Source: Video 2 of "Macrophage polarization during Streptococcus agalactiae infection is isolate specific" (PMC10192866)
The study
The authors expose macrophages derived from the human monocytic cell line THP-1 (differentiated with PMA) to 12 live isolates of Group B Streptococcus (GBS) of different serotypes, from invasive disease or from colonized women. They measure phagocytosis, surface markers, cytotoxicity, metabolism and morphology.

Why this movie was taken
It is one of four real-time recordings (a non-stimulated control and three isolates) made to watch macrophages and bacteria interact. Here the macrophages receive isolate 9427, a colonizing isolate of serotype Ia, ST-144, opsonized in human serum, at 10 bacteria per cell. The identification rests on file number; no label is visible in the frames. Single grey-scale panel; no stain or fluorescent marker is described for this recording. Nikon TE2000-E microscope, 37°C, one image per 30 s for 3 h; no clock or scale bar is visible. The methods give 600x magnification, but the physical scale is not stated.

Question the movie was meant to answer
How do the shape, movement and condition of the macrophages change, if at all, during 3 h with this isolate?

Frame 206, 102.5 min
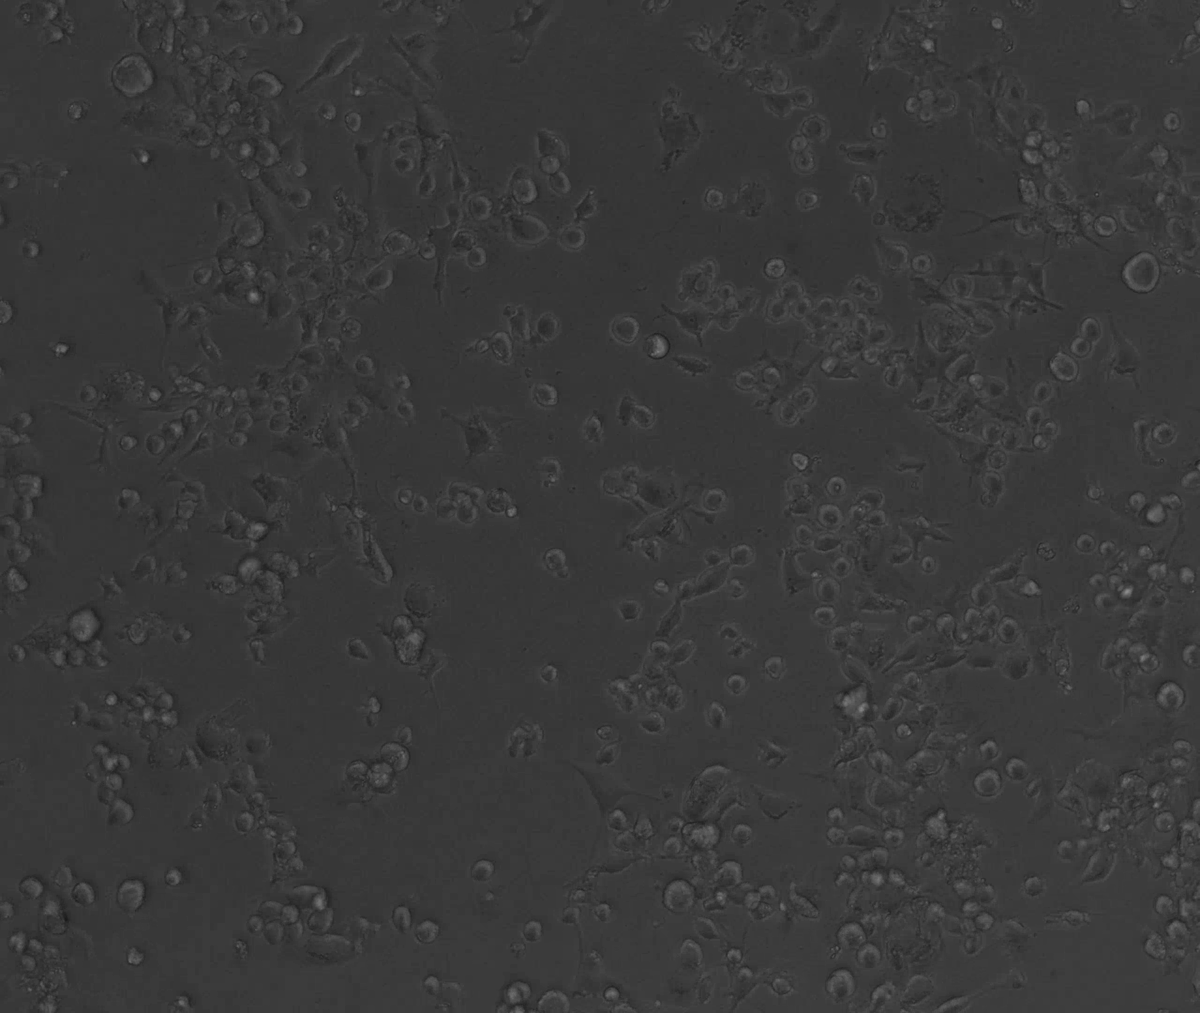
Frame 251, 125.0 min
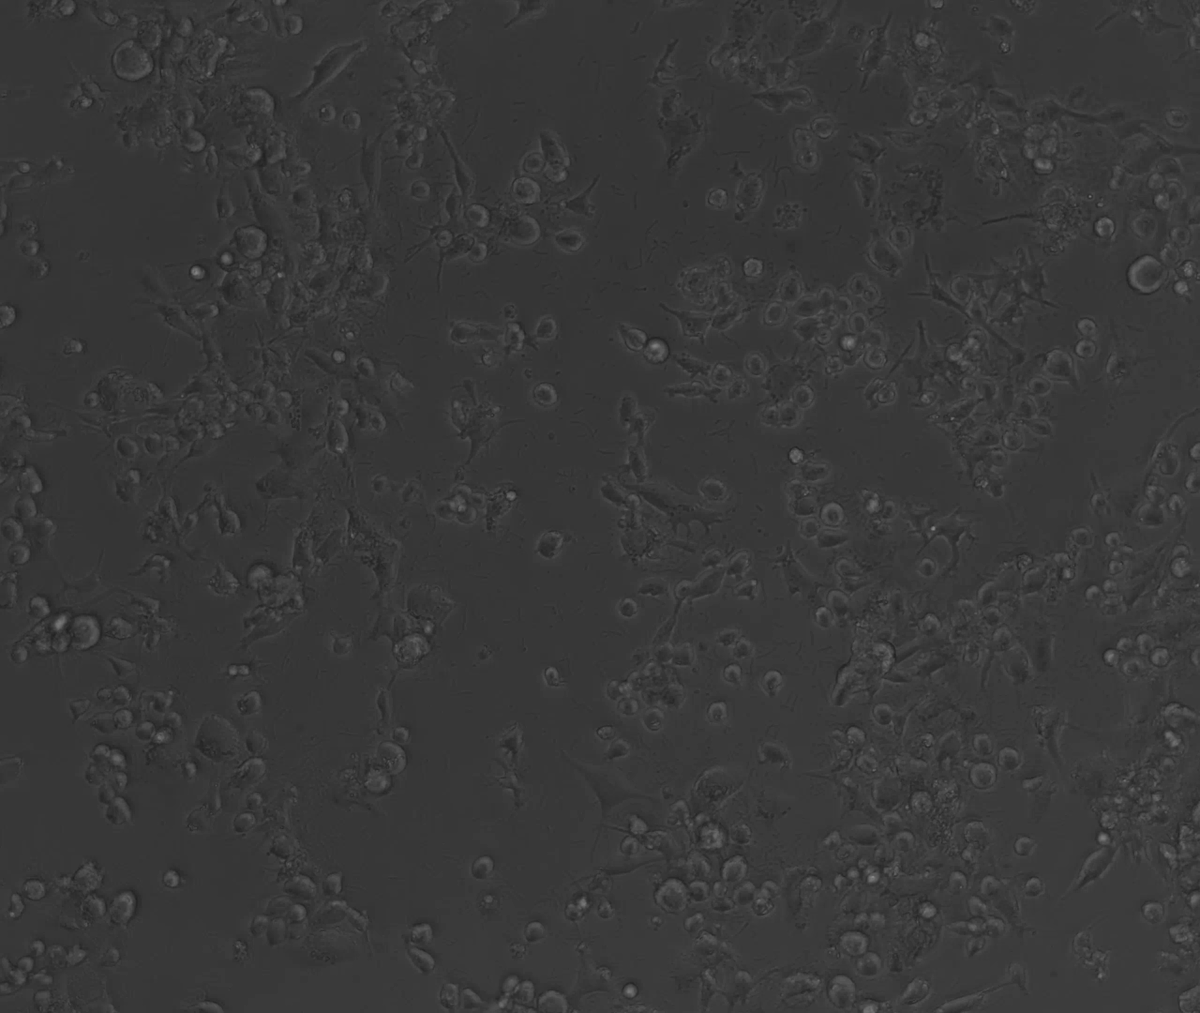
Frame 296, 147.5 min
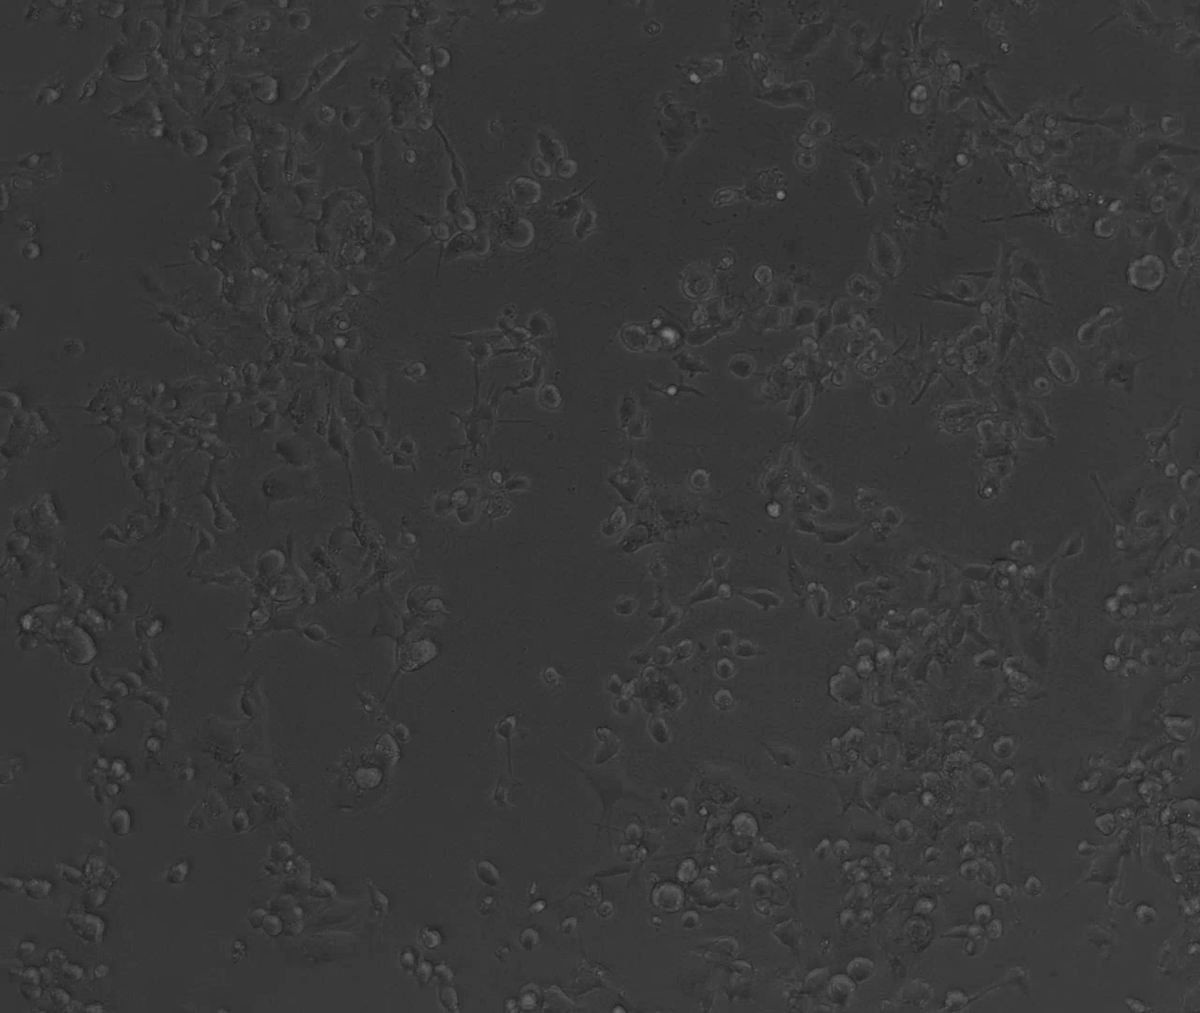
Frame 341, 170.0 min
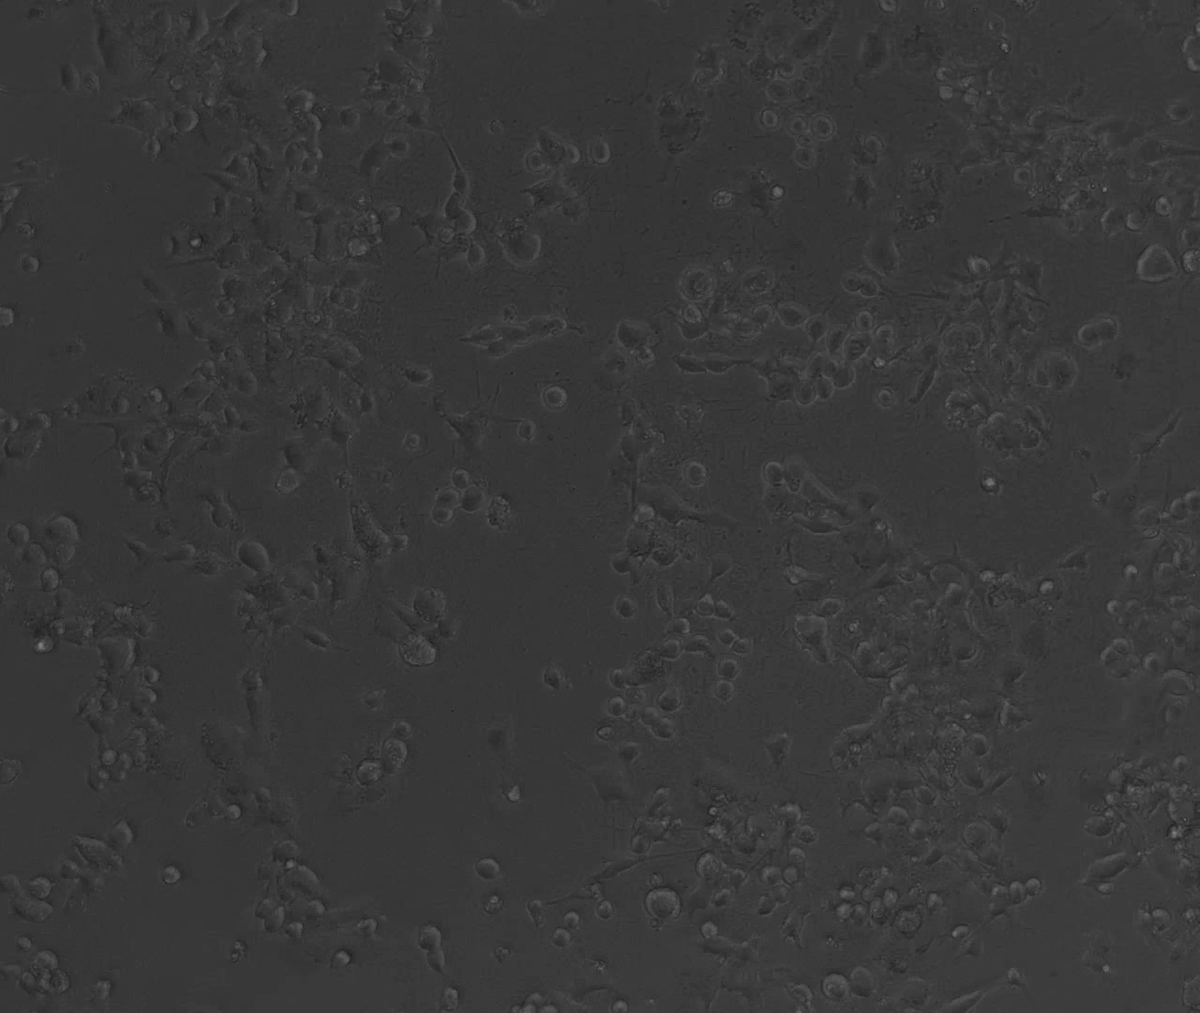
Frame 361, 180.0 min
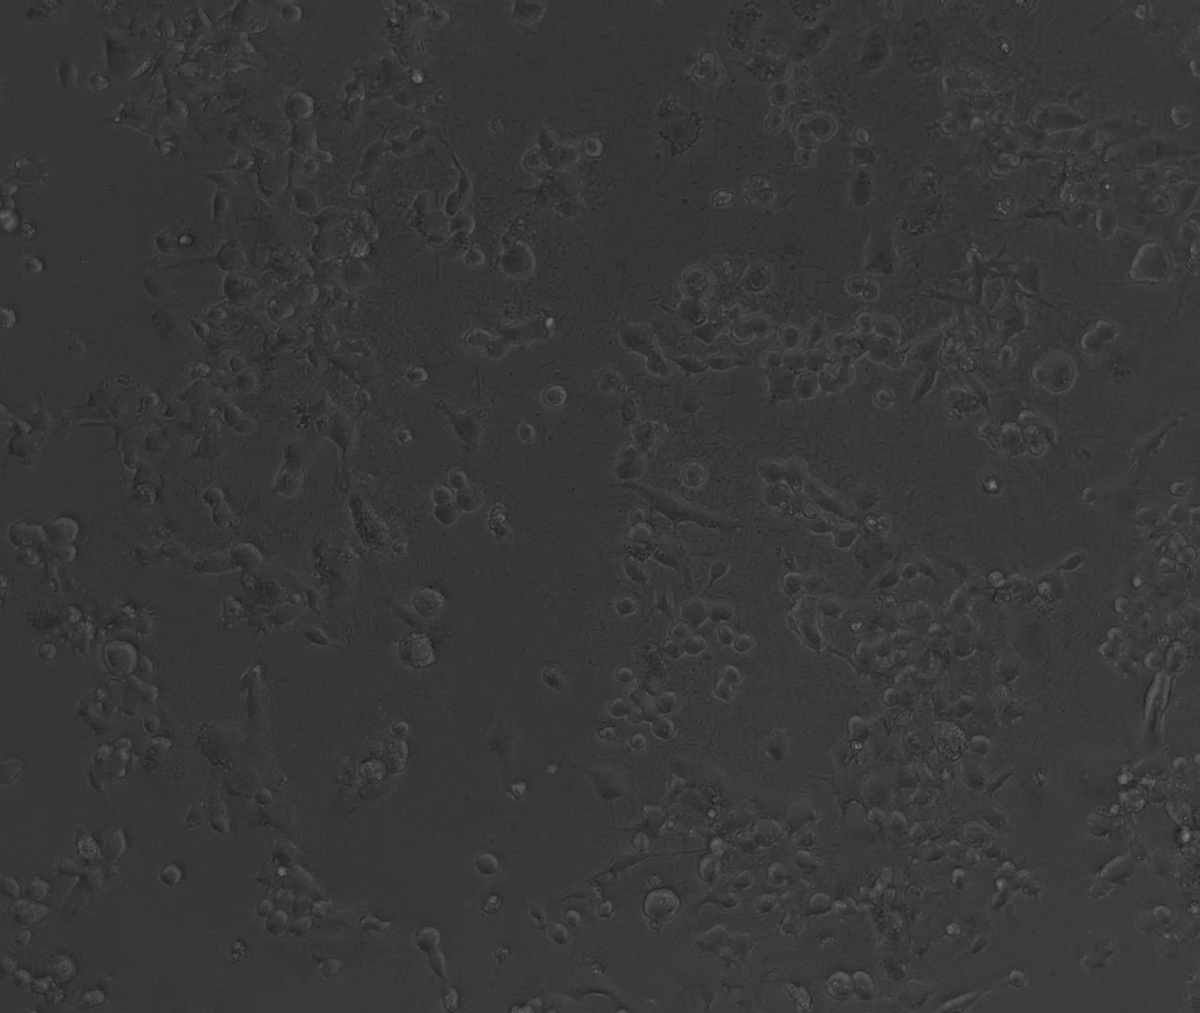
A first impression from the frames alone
Late loss of bright, raised cell profiles could be lytic loss of refractility rather than healthy spreading. Seen: the area of bright, raised cell surface falls by about half from 100 to 180 min by earlier measurement, while the unstimulated recording rises slightly. Late cells look flatter, darker and more ragged. The notes favour spreading. Established: a permeabilised or pyroptotic cell can also swell, flatten and lose phase brightness without bursting into debris, and GBS hemolysin can permeabilise cells and activate inflammasomes in other work. Inference: some late flat cells may be dead but still attached. The change overlaps in time with the thread increase, which suggests but does not show a dose relation.

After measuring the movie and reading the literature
Late dimming of macrophages: real, cause unresolved
Macrophages given one Group B Streptococcus isolate lose their bright raised look in the last 80 minutes of one movie, but whether the dimmed cells are spreading, dying or partly just imaged differently cannot be told without a dye, and the paper already reports swollen, ruptured cells in this movie.

Two tests come first because they are missing. No permeability dye was used, so no dimmed cell can be called alive or dead; and I did not measure single-cell area, so 'spreading' is also inferred.

What is seen: in this one movie the macrophage layer loses its bright, raised profiles between 100 and 180 min. Area more than 10 grey levels above local background falls from 3.84 to 2.26%, and bright round peaks from 47 to 5; the one unstimulated control does not fall. The size depends on threshold: 23, 41 or 72%. The fall is smooth under steady lamp level. Part may be optical: some fixed specks fade, others do not, and round cells were also less bright in frame 1.

The other stimulated movies do not repeat it cleanly. In Video 4 much of the fall is a one-step change of the whole field at frames 278-279. In Video 3 the fall is large only after scaling by a background that brightens; unscaled it is 6.84 to 5.93%.

Is it death? Of 6 sudden-dimming detections after frame 200 I followed one. A bright cluster collapses within 3 min; of about 4 pieces, 2 go on reshaping to the end, 1 granular piece shifts and 1 becomes a ragged remnant. In mouse macrophages movement stops when the membrane becomes permeable, so at least those 2 pieces speak against loss of brightness always meaning death. They say little about other cells. Sudden events total 19, against 23 in the control, though 3 against 1 in the last 60 frames. Flat areas grow stiller late (correlation 0.49 at frame 281, 0.66 at 341), close to control (0.70) but in the direction that death would also give.

The lytic reading is therefore open. The paper measured about 70% LDH release for this isolate and describes swollen, ruptured, probably dead cells in this very movie; the group later reported high IL-1beta and IL-18 at 3 h for it, and hemolytic serotype Ia GBS is known to lyse THP-1 macrophages. That death occurs is in the source; that dimming measures it is not shown.

My ranking is 45% mainly live flattening with a dead minority, 30% mainly optical, 25% mainly lytic. What remains new is only a time course of dimming, with its cause untested. A dye added to the same recording, with focus held, would decide.

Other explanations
1) Lytic or pyroptotic loss of brightness as main cause, about 25%. For: isolate 9427 gave about 70% LDH release at 3 h; the authors report swollen, ruptured, probably dead cells here; the same group later found high IL-1beta and IL-18 at 3 h for 9427; one piece of the followed cluster ends ragged; motion slows after frame 320. Against: 2 of about 4 pieces keep moving after dimming, while in mouse macrophages movement stops as the membrane becomes permeable; total sudden events are no higher than control (19 against 23). 
2) Focus or optical drift, including scatter from the growing bacterial layer, about 30%. For: some fixed specks fade or soften; remaining round cells look dimmer and shaded from one side late; 99th percentile falls only 23%, enough to move a high threshold strongly; Video 4 shows such a change can mimic the effect. Against: no step in the main movie; bacterial chains and cell edges sharp late; some outlines truly change shape. 
3) Detachment of bright cells: not measured. 
4) Lamp change: excluded as a large effect in the main movie.

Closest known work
PMC10192866 (source, passages opened), nearest: same movie; swollen, ruptured, probably dead cells and about 70% LDH already reported; no brightness or timing. Left as new: only the descriptive time course of dimming, whose cause is open. 
PMC13128655 (passages opened): same isolates including 9427; high IL-1beta and IL-18 at 3 h, 'consistent with pyroptosis'; no brightness course in passages read. 
PMC3617175 (passages opened): serotype Ia GBS and hemolysin mutant in THP-1 macrophages; more lysis with the hemolytic strain at MOI 5-10; different strain, fixed-cell microscopy. 
PMC5682879 (passages opened): mouse macrophages, RodTox; loss of movement and swelling accompany permeability and precede lysis; different stimulus. 
PMC6994697 (search opening only): label-free phase imaging of lytic death and apoptosis.

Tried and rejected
Lamp step in the main movie: excluded. Stage drift: sampled shifts mostly below 1 px after frame 21. Single-frame splice or focus step: absent in main, present in Video 4. Late wave of abrupt dimming: not found, and the detector does find the visible event at frame 324, x 622, y 330; it misses slow dimming. Motility arrest: slowing after frame 320 is real in the measure but reaches only control level. Textured-area change (51.7→53.6%) not used, since bacteria add texture. A check printed nothing and was rerun as a check. Withdrawn from the first draft: that the fall recurs in both other stimulated movies, that turnover proves dimmed cells are alive, and that fall and toxicity do not match across isolates; the other two movies are too confounded for that.

